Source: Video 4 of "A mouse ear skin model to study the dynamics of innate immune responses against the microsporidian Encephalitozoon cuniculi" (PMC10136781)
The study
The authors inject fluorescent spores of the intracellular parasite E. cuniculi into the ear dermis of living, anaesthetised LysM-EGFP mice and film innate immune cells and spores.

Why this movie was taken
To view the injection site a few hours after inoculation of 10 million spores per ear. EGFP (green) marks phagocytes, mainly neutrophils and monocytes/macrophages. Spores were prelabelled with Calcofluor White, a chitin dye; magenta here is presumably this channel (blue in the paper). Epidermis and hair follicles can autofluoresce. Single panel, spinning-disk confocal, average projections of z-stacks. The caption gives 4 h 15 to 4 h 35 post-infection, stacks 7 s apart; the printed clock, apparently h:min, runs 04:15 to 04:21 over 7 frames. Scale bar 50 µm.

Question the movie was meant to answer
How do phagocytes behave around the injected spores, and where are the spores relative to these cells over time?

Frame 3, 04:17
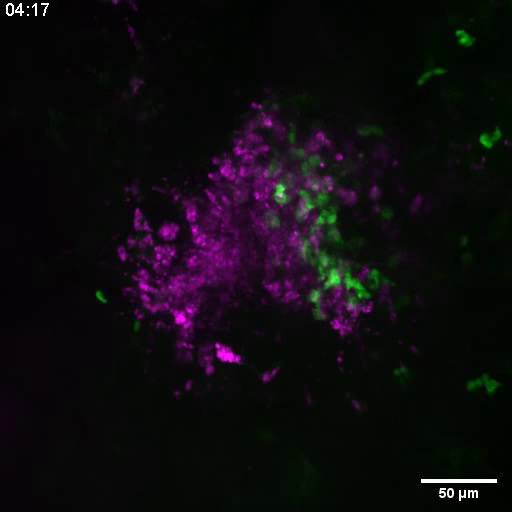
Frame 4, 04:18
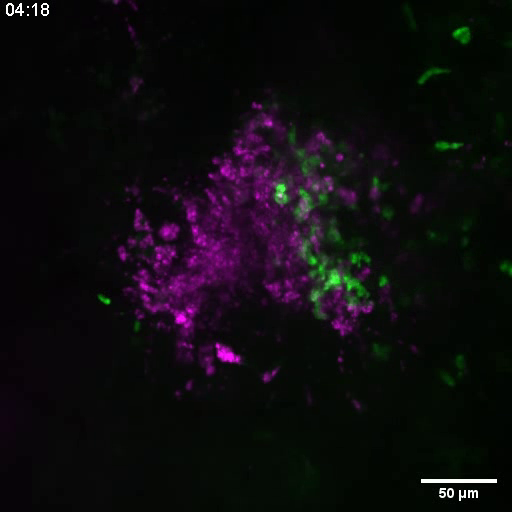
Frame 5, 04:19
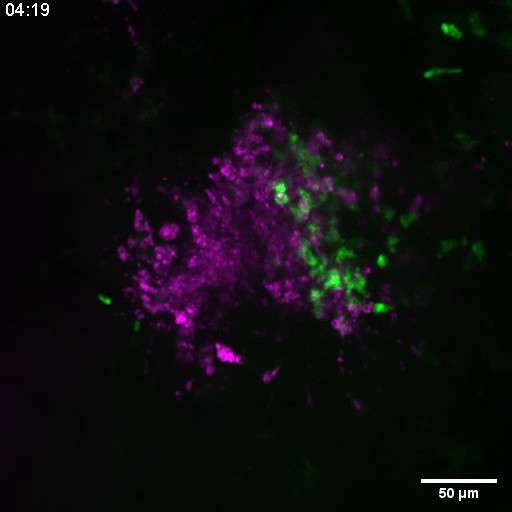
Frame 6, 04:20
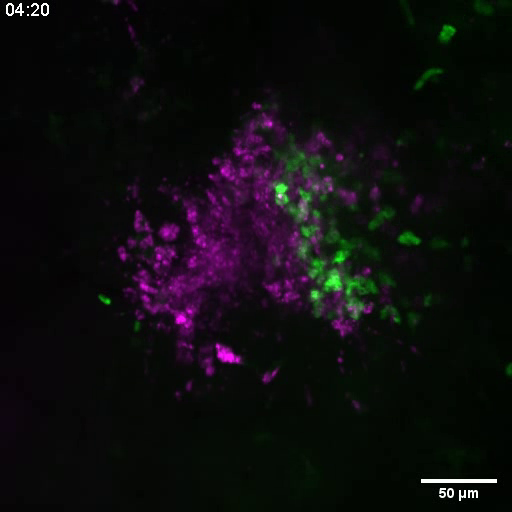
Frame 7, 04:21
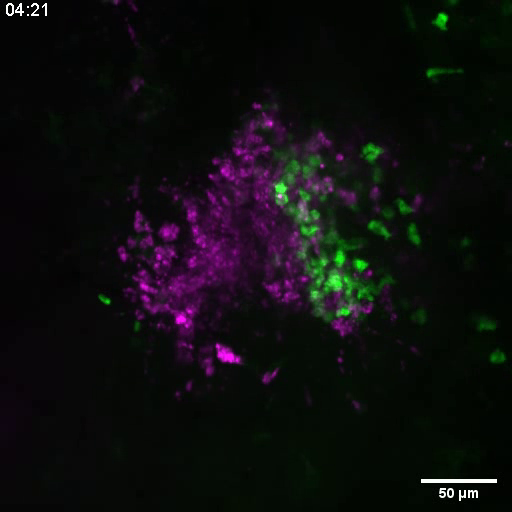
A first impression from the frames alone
Phagocytes may arrive in single file along a shared path rather than as independent wanderers. Seen: at 04:19 three dim EGFP cells lie in a rough row leading outward from the crowded flank. At 04:20 and again at 04:21 a similar row lies about 15-25 µm closer to the deposit. The two rear cells keep a spacing of roughly 20 µm, and a bright cell at the field margin at 04:18 fits the earlier position of the last one. The notes treated these cells separately as appearing or vanishing. Inference: one matching explains them as a file moving inward at about 20 µm/min, each cell following the same slightly angled line. Known: neutrophils are fast interstitial crawlers and can follow collagen, vessel walls or trails left by other leukocytes. The matching is not unique: the cell touching the isolated clump at 04:19 could instead be the lobed cell about 12 µm away at 04:20.

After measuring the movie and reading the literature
A file of immune cells cannot be established
Green immune cells do line up beside the spore deposit in three frames, but the frames are probably 2 to 3 minutes apart and shorter matches between the cells exist, so this movie cannot show whether they walk in single file.

The test that would decide this cannot be run: following each cell between frames needs the original stacks, and a shared route needs a vessel or collagen label. What follows concerns one row of three cells in one movie.

Phagocytes reaching a spore deposit could come one by one or follow each other. The cells of the reader's row are there, without drift or repeated frames. Matched as a file they step 17-25 µm inward per frame, the rear two 20.0, 20.0 and 24.0 µm apart.

Their identities are not fixed by the data. Four of six file steps are at least 21 µm, about the spacing, so a cell may land where its neighbour was. Least-distance assignment prefers other links, of 0.7, 4.2 and 6.0 µm, and takes 0 of 5 file links up to a 30 µm limit, 1 of 5 at 40 µm. Against this, it leaves the rear cell of frame 5 without a partner. Brightness changes do not help: 13 of 117 linked movers in Video 3 vary as much.

Time is also uncertain. In Supplementary Figure 3B the same field appears with panels 4h22 and 4h30 that look the same as frames stamped 04:18 and 04:21. The interval is then 2.3-2.7 min, agreeing with the caption and sessions, and 20 µm/min falls to 8-10, within the paper's infected range. Across a comparable gap in Video 3, linking recovered only 77 of 122 movers over 10 µm.

I counted tandem-like events against shuffled frame order. The flank has 2, P=0.046, but was chosen after the row was seen. The whole field has 9 against 6.0 expected, P=0.18; Video 2, 88 against 85.4, P=0.42; the PBS control, 14 against 12.1, P=0.34. Video 3 has 27 against 16.9, P=0.023. So 1 of 3 other movies shows an excess, uncorrected, and a shared direction would also give it.

In Video 3 one pair leaves the deposit in loose tandem: the follower starts about 40 µm behind and from frame 14 keeps 7-12 µm from the leader's path. It is hand-picked and outbound.

The paper reports pooled speed, displacement and straightness, and draws arrivals as separate arrows; I found no shared path. The nearest opened paper reports neutrophil squads in capillaries, where followers tend to diverge (PMC7220926).

Conclusion: real cells, file unproven; independent inward traffic is likeliest, inferred. Cause is untested. The firmest new point is the clock mismatch.

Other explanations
1. Real inward file on a shared route or leader's trail, about 20%. For: spacing, flank and Video 3 excess, outbound pair, 8-10 µm/min lies within the paper's infected range (maximum about 12). Against: 0 of 5 links preferred up to 30 µm, no excess in the whole field or Video 2, no vessel or collagen label, one event.
2. Shared direction from one entry point or gradient without following: not separable from the best explanation, and would also raise tandem counts.
3. Mostly slow cells plus entries into focus, about 15%. For: 0.7-6.0 µm links. Against: (476,248) must vanish and (403,207) appear; fast cells exist in Video 3 (up to about 15-25 µm/min between frames).
4. Drift, repeated frames: rejected.

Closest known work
PMC7220926 (passages opened), the nearest: pairs of consecutive neutrophils in capillaries; followers take the alternate branch in 72%. Same: ordered trains of neutrophils. Differs: liver and lymph-node capillaries, densely tracked; here dermis, vessels unlabelled.
PMC8298094 (passages opened): zebrafish swarms; the introduction summarises mouse scouting and synchronised amplification. Same: directed group arrival. Differs: no single-file claim in passages read.
PMC6990489 (passages opened): same ear model with S. aureus; speed and straightness only in passages read.
PMC8435793 (abstract opening only): same model.
Eight searches found no direct test of path sharing by dermal neutrophils; a limited search. What would be left as new is dermal file movement, which is not shown here.

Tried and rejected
Automatic tracking of the Video 3 pair jumped to static objects; replaced by hand-guided positions snapped to intensity centroids. Jitter surrogates were rejected as a null because counts exceeded all 25 in every movie, PBS included; shuffled frame order, which keeps tissue geometry, replaced them. Unsteady brightness was dropped as evidence against identity (13/117 linked movers vary as much). An earlier draft said nearly all file steps equal or exceed the spacing; corrected to 4 of 6 at least 21 µm. Drift, repeats and Video 2 being a copy of Video 4 excluded. The figure-to-frame match is by eye; the figure was not in the sandbox.

